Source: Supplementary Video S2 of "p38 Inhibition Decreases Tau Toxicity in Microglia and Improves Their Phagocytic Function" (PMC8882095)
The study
The authors add recombinant human tau protein to cultures of primary mouse microglia, the resident macrophages of the brain, and test how the cells respond and what part phagocytosis and p38 MAPK signalling play.

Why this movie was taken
It compares the handling of extracellular tau with and without cytochalasin D (CytoD), a drug used as a phagocytosis inhibitor. Microglia from newborn C57BL/6J mice were given 0.5 µM tau labelled with the dye Cy5 (red). Left panel: tau-Cy5 without CytoD. Right panel: tau-Cy5 with CytoD (10 µM; the methods describe a 30 min pre-treatment). Cells are seen in transmitted light with the red Cy5 signal overlaid; diffuse red is tau-Cy5 in the medium. Blue lines are drawn by the image-analysis software around Cy5 signal scored as internalised tau. Incucyte S3, 10x objective, one image per hour according to the methods; the printed clock runs from 0 to 24 h. Each field is 1.29 x 1.29 mm; scale bar 400 µm.

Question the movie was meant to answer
How do the amount and location of tau-Cy5 signal, and the look of the cells, change over 24 h in each panel, and do the panels differ?

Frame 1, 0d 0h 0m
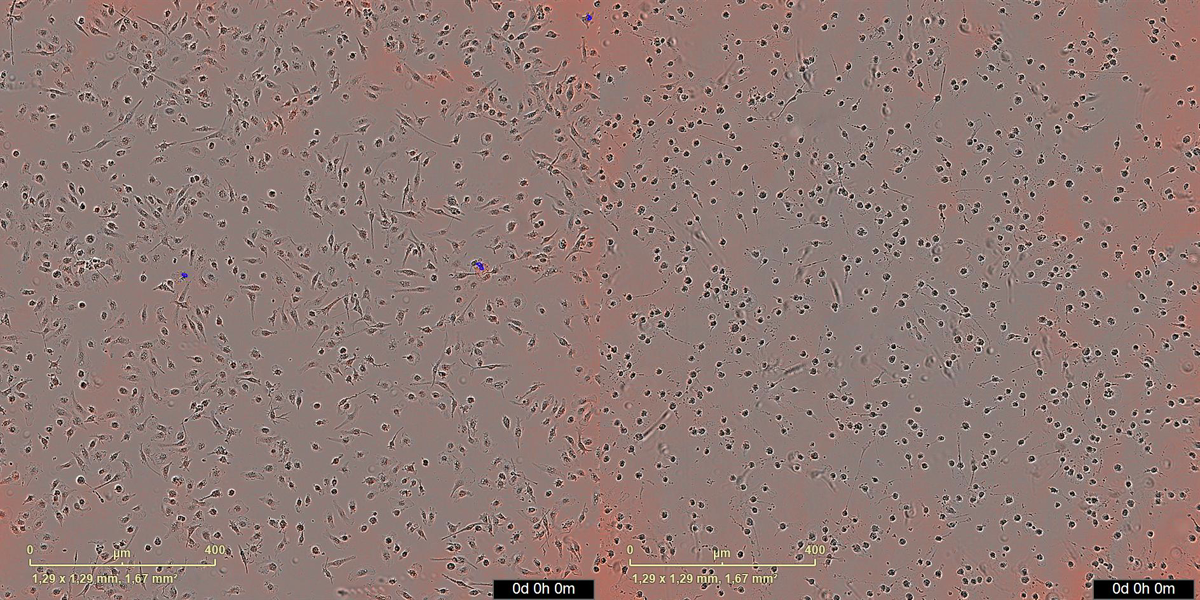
Microglia survey brain tissue and clear debris and protein by extending actin-driven membrane: branched and cortical actin push out ruffles and phagocytic cups that close around cargo, which then moves through endosomes to lysosomes. Extracellular tau can enter by this route, but work in other cells and in microglia also points to receptor-mediated endocytosis and macropinocytosis, which differ in how much they depend on actin. CytoD caps the growing ends of actin filaments, so this experiment asks how much tau-Cy5 accumulation needs a working actin cytoskeleton; it is not a selective test of phagocytosis.

At time zero the untreated microglia are adherent and polarised, many of them spindle-shaped with tapering processes, among some rounder cells. The CytoD-treated microglia have already contracted: most are compact, dark, round bodies, some with thin, beaded or broken-looking strands where processes probably failed to retract cleanly as the actin collapsed. That fits the 30 min pre-treatment, and shows the drug is active before uptake can be judged; whether these cells are all healthy cannot be told from shape. Tau-Cy5 is still essentially extracellular in both cultures, a patchy diffuse haze, with only about three spots scored as internalised, all in the untreated culture.

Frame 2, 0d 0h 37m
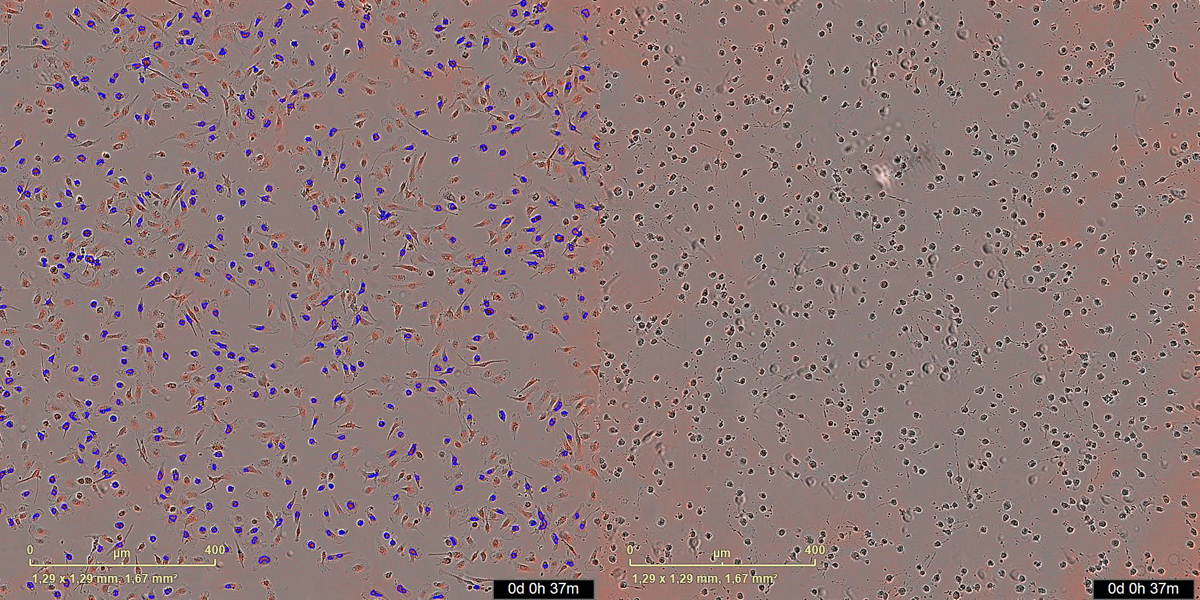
The untreated microglia have rapidly concentrated tau-Cy5. Within 37 minutes nearly every cell body carries signal, and the scored spots rise from three to nearly four hundred. Many cells also spread thin, veil-like lamellae, so their actin is actively pushing membrane outward. Ruffling of this kind could feed macropinocytosis, alongside receptor-mediated endocytosis (tau can enter primary microglia by binding CX3CR1, PMC5558740), though neither route is resolved here. Scoring favours compact cells, probably because their signal is stacked in a smaller area; flatter neighbours hold visible tau-Cy5 but often escape outlining, so the outlines undercount tau-positive cells.

The CytoD-treated microglia remain round and none crosses the scoring threshold, but many of their bodies have begun to take on a faint tau-Cy5 tint, far weaker than in the untreated cells. Rapid, heavy accumulation therefore needs intact actin, while a slow component starts early despite the drug. At this resolution, surface-bound tau cannot be separated from internalised tau, and CytoD may also change binding or cell health.

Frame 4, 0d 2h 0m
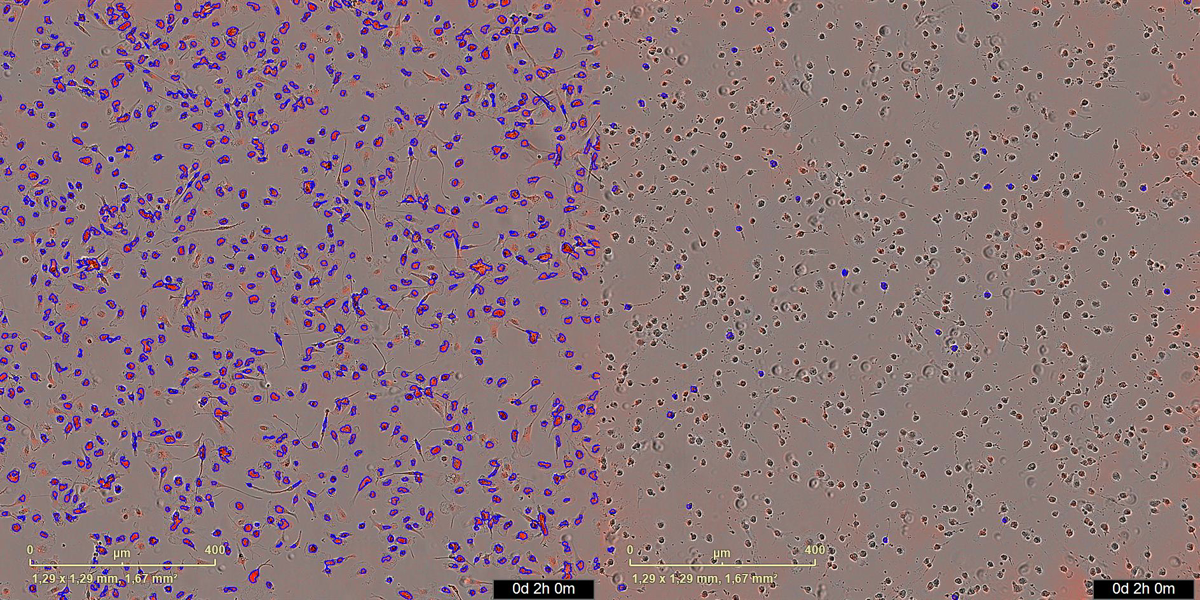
The untreated microglia keep loading tau-Cy5 and gather it around the cell centre. By two hours most cells are scored and many outlines enclose intense signal, whereas an hour earlier numerous flat cells carried only weak, spread label. Continued uptake probably combines with endosomes moving inward along microtubules and fusing near the nucleus. The outlines trace this dye-filled pocket, not the cell: faint lamellar rims and long processes still extend well beyond many of them, so the cells remain spread while their cargo is packed centrally. Packing concentrates the dye, so the rise in scoring overstates new uptake.

The CytoD-treated microglia stay round, but many now hold faint tau-Cy5 and nearly forty of roughly 700 cross the scoring threshold, after one at one hour. The block is therefore strong but incomplete. Slow actin-independent endocytosis, residual actin function, surface binding or dye entering damaged cells could each explain this leak.

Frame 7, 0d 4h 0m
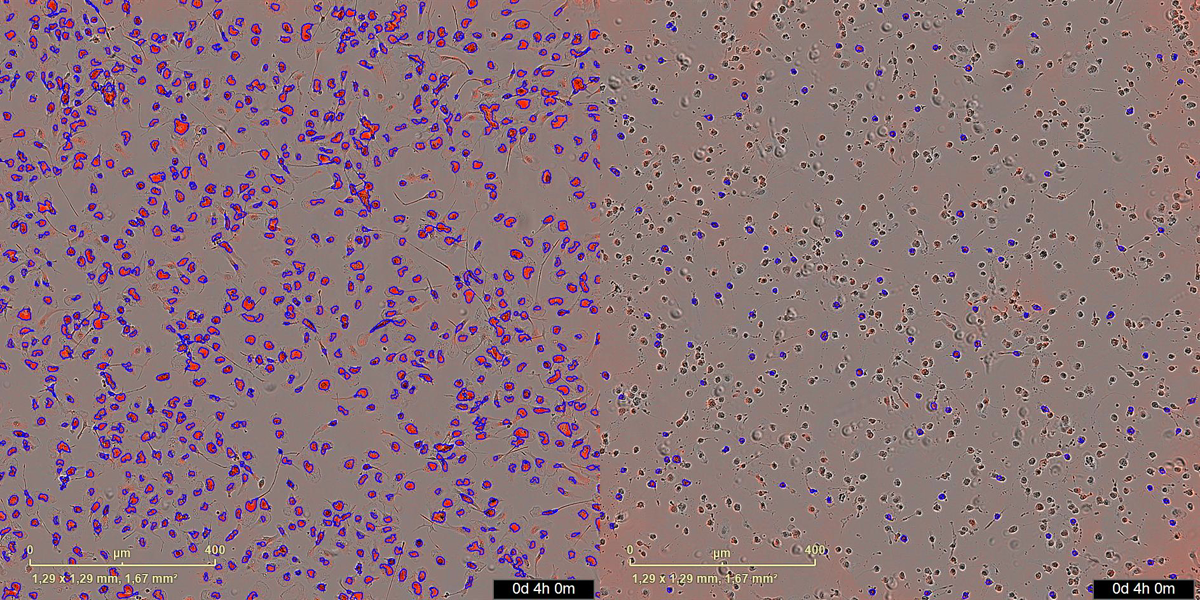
The untreated microglia have moved from recruiting tau-positive cells to loading each cell more heavily. Most were already scored at two hours, and by four hours the number is almost unchanged while the tau-Cy5 inside many outlines is broader and much brighter. Several dye pockets are already crescent- or kidney-shaped, as expected if endosomes and lysosomes crowd beside the nucleus. Thin lamellae and long processes still reach beyond the pockets, so the cells have concentrated their cargo without rounding up. Because Cy5 can remain after tau is digested, the signal tracks accumulated dye rather than intact tau.

The CytoD-treated microglia remain round while their scored number climbs from nearly forty to about 125-130, still less than a fifth of the cells and mostly dim. Most cells that were scored stay scored and grow brighter. Positive cells are scattered, including where the surrounding haze is weak, so background alone cannot explain the rise. Its gradual course fits slow endocytosis with little actin dependence, but slow surface binding or progressive leakiness of damaged cells remains possible. CytoD thus slows accumulation strongly without abolishing it.

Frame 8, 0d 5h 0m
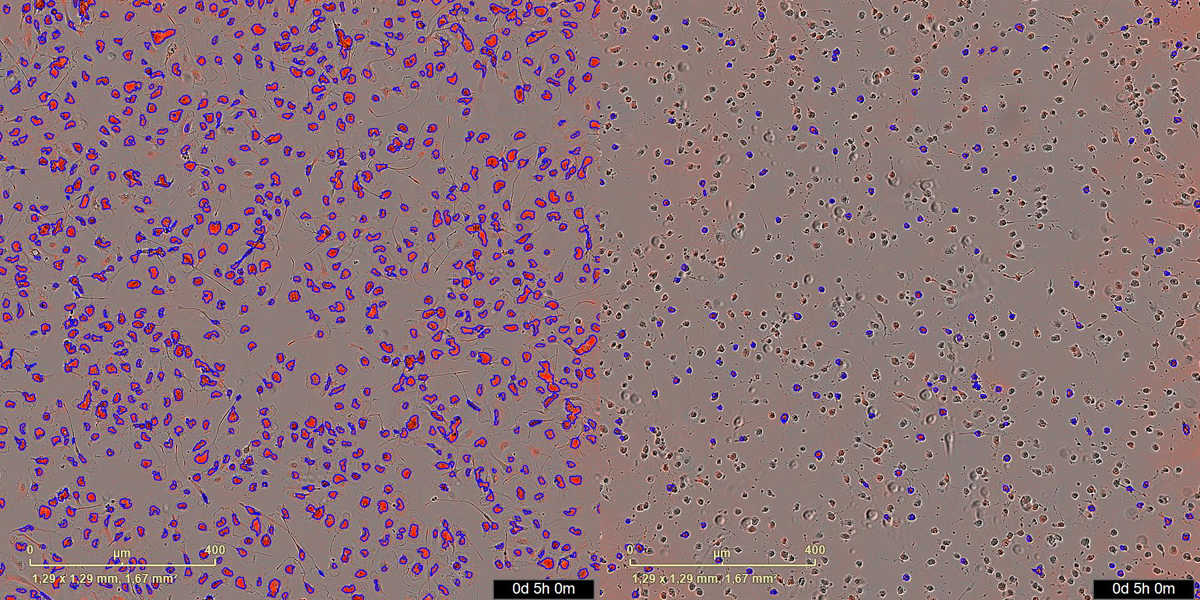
The untreated microglia keep accumulating tau-Cy5, now mainly by loading cells that are already positive: intense signal fills more of many outlines, while thin lamellae and long processes still surround the central dye pockets. Continued uptake and retention of dye in endosomes and lysosomes probably explain this, although clustering of neighbouring cells makes some of the larger outlines.

The CytoD-treated microglia show how the leak develops. The imaged area has shifted, but many cells can be matched because they keep the same arrangement and even the same stiff-looking processes, as expected if actin-driven motility is still blocked. Roughly seven in eight matched positive cells stay positive and become brighter, and about two new cells cross threshold for each one lost, some of which already carried dim tau-Cy5 an hour earlier. Individual cells therefore gain dye gradually, which argues against sudden membrane rupture in these cells; slow endocytosis, surface binding and slow leakage all remain possible. About 160 cells are now scored, and most remain below threshold.

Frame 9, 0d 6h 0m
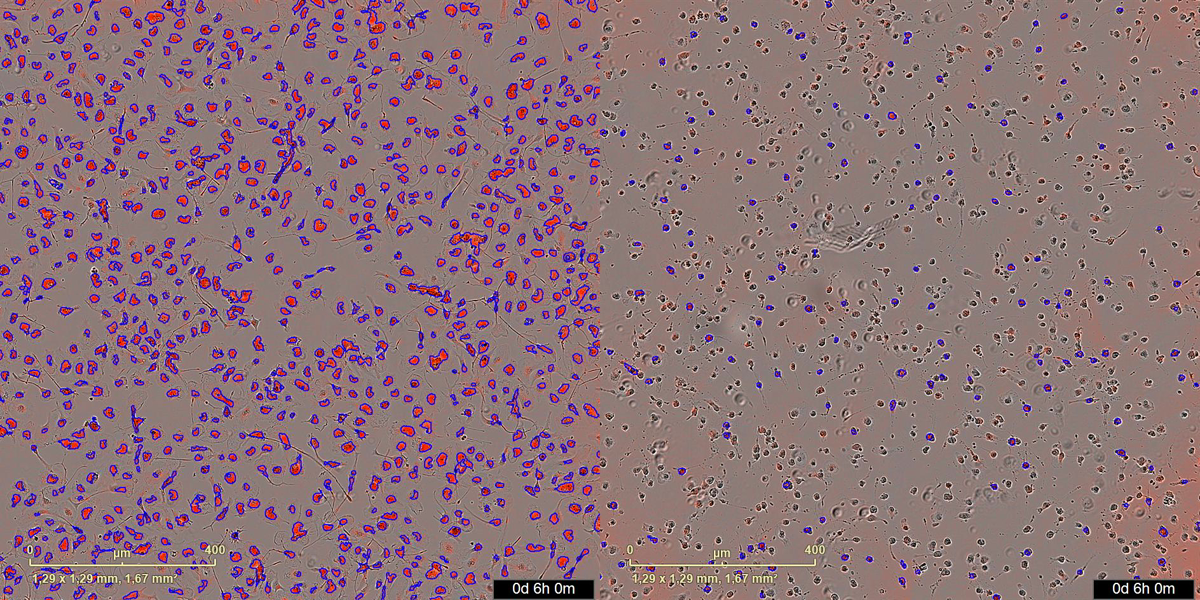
The untreated microglia have largely stopped recruiting new tau-positive cells, and loading is slowing: nearly all cells already carry strong tau-Cy5, and the brightest areas still grow a little this hour. More of the dye pockets are narrow or elongated, and many cells have long processes among broad, faint lamellae. Cargo may be spreading along the cell as endosomes and lysosomes travel on microtubules, though a shifted field could contribute. Thinning the signal in this way would dim an outline without any tau being lost.

The CytoD-treated microglia look unchanged as a population: about 150 cells are scored, against about 160 an hour earlier. The field appears to have moved to different cells, because no part of the arrangement seen at five hours can be recognised, so persistence of individual cells cannot be judged this hour. The similar fraction in a new area suggests that the slow leak is culture-wide and nearing a limit. Most cells remain round and unscored even with tau-Cy5 haze nearby, so supply alone does not explain their low signal.

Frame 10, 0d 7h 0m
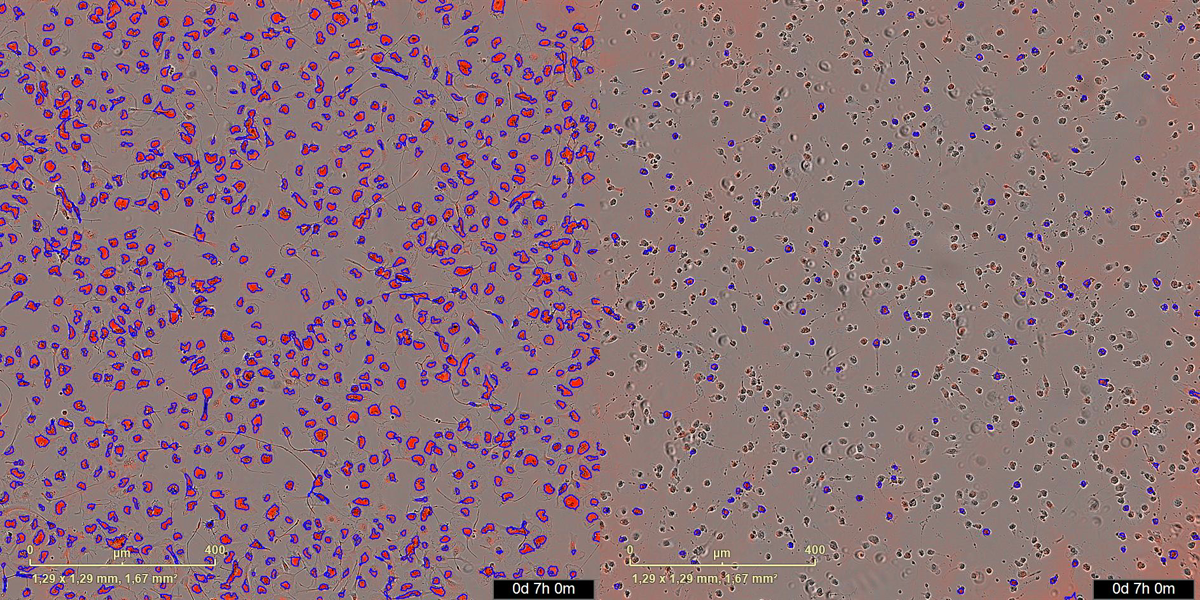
The untreated microglia are approaching a ceiling in tau-Cy5 load: almost every cell is still strongly labelled, and the labelled area grows only slightly this hour. Narrow dye pockets, long processes and faint lamellae remain, without clear further elongation. A plateau could mean uptake has slowed, or that uptake is balanced by recycling or release. Many of the brightest pockets are also saturated in the image, which would hide further loading.

The CytoD-treated microglia show little net change, with about 150 still scored. The field has shifted, but most cells can be matched: about nine in ten positive cells stay scored, and roughly fifteen new crossings slightly outnumber ten dropouts. The brightness of the persistent cells is steady. Dye therefore remains with these cells, either bound or internalised, and the slow leak is not visibly accelerating despite widespread tau-Cy5 haze. Cells keep their rounded bodies and stiff processes, consistent with continuing actin disruption.

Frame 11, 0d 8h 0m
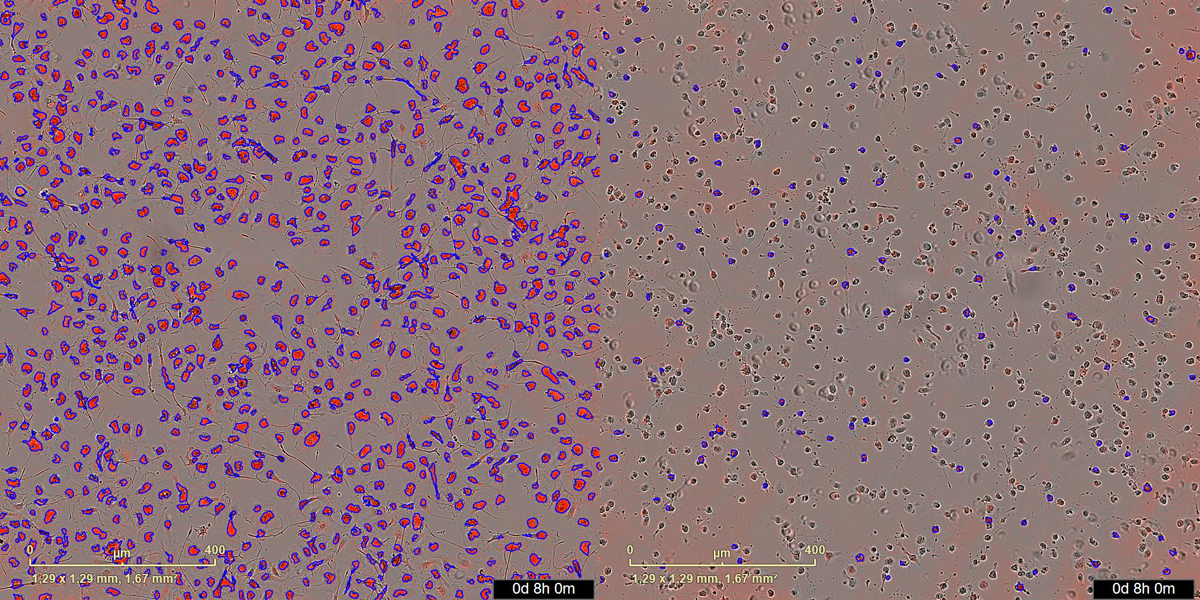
The untreated microglia keep a high tau-Cy5 load, and slightly more of their dye pockets are elongated. In places the outlines run along long, thin processes instead of ending at the cell body. Dye-carrying endosomes and lysosomes probably spread along microtubules there, so slightly smaller intense areas need not mean degradation or release. I cannot match these cells one by one, so whether processes have lengthened is uncertain.

The CytoD-treated microglia begin to lose scored signal, from about 150 to about 125 cells. After allowing for a field shift, roughly three-quarters of matched positive cells remain scored, but dropouts outnumber new crossings by about twenty-three to three, and the cells that stay scored also dim. This is a directional decline rather than threshold flicker alone. Slow detachment, recycling or release of dye could cause it, as could a change in focus or in the haze against which the cells are scored. Their fixed arrangement and rounded bodies fit persistent actin disruption.

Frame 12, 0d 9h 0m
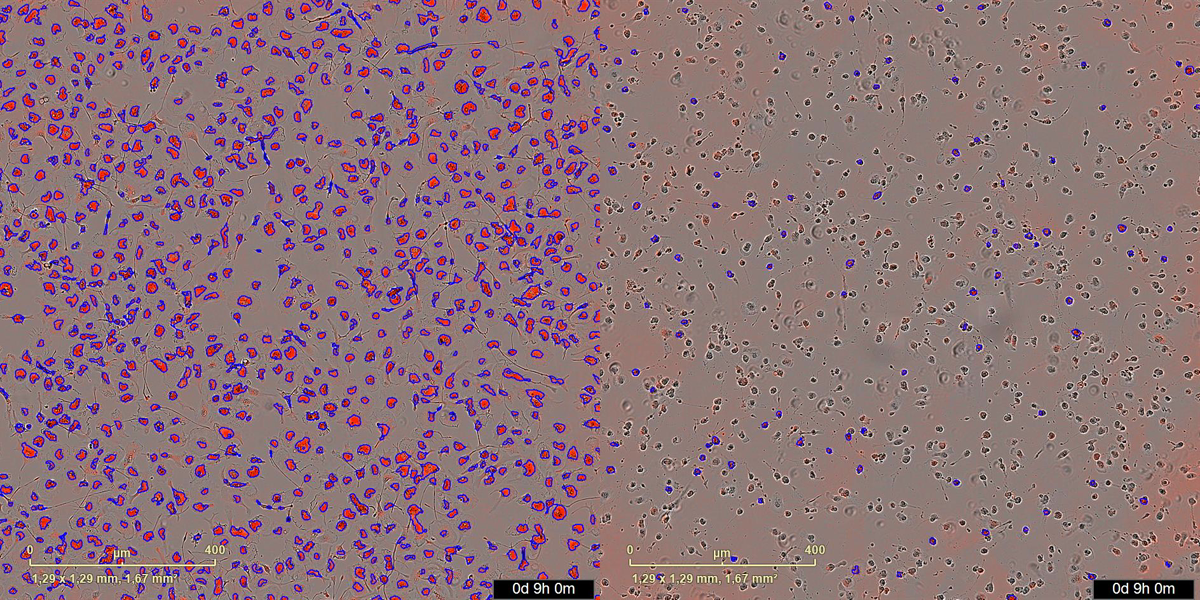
The untreated microglia hold their tau-Cy5 load: nearly every cell is still strongly labelled, with no clear gain or loss. Rounded, crescent-shaped and narrow dye pockets mix with long processes and faint lamellae. That fits a balance between uptake and recycling or release, but saturated pockets could still hide slow loading.

The CytoD-treated microglia continue to lose scored signal, from about 125 to just under 100 cells. After allowing for a field shift, about two-thirds of matched positive cells remain positive, including nearly all of one tight cluster, while dropouts outnumber new crossings about four to one. Many dropouts, including one elongated cell, still look labelled, so they have dimmed rather than emptied. Cells that were never scored dim slightly too. That culture-wide fade could be slow detachment or release of dye, but a small focus or background change could produce it as well. Rounded bodies and fixed processes persist.

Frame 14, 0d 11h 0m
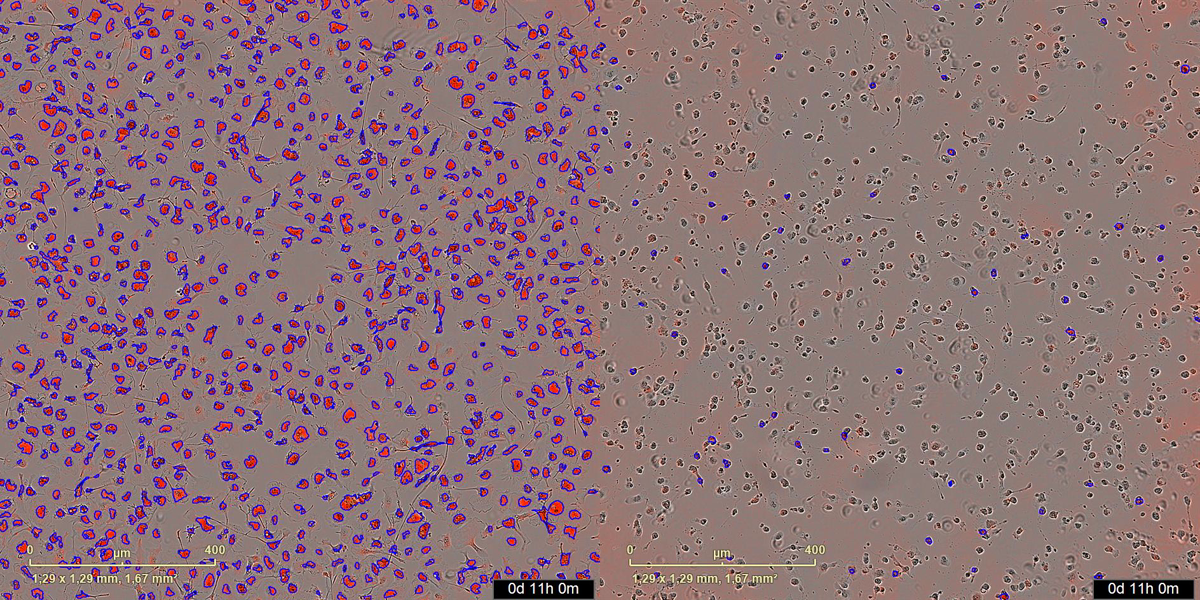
The untreated microglia hold their tau-Cy5 load for another two hours: almost every cell is still strongly labelled, with no sustained gain or loss. Round, crescent-shaped and narrow dye pockets still coexist, and the cells' arrangement keeps changing in a way that a simple field shift does not easily explain, so these cells are probably still remodelling and moving. Retention in endosomes and lysosomes, or uptake balanced by release, would give this steady state; Cy5 cannot show whether the tau is intact.

The CytoD-treated microglia lose more scored cells, from just under 100 to about 60. In the shared area, dropouts outnumber new crossings about seven to one, and the bright cells that stay scored lose some of their signal. This is a steady, directional decline shared by bright and dim cells. Detachment of bound dye, release, Cy5 fading and a focus or background change all remain possible. The persisting cell arrangement, rounded bodies and stiff processes show no sign of actin recovery, although some pale, blurred bodies may be loosely attached or unhealthy cells.

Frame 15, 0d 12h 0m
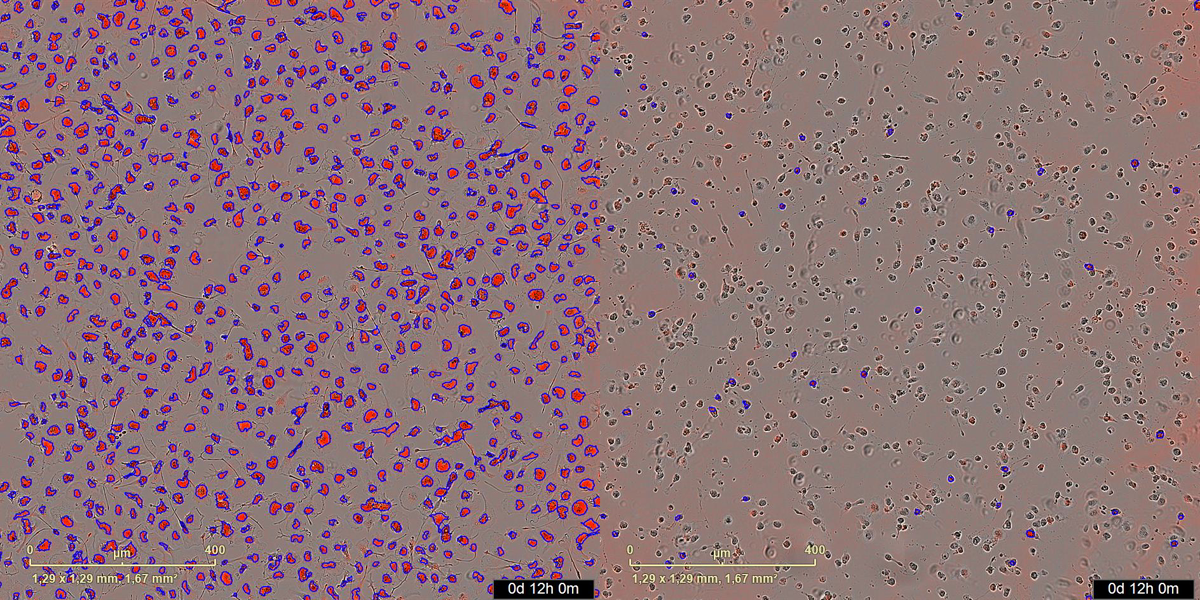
The untreated microglia still hold their tau-Cy5 load: nearly every cell stays strongly labelled, with rounded, crescent-shaped and narrow dye pockets still mixed. No clear gain or loss this hour leaves the balance of retention, uptake and release unresolved.

The CytoD-treated microglia keep losing scored signal, more slowly: just over fifty cells remain scored. After allowing for a field shift, about three in five matched positive cells stay positive, and dropouts outnumber new crossings about three to one. Some dropouts still look labelled, so they have dimmed slightly or lost contrast rather than emptied. Losses have exceeded gains in every comparison since seven hours, which makes random flicker alone unlikely. Gradual detachment or release would fit, as would Cy5 fading or a slow focus drift, although the untreated culture imaged alongside does not fade. Linked cells and beaded processes keep their shape and spacing, consistent with actin-driven motility remaining blocked, though inactive or dying cells could look similar.

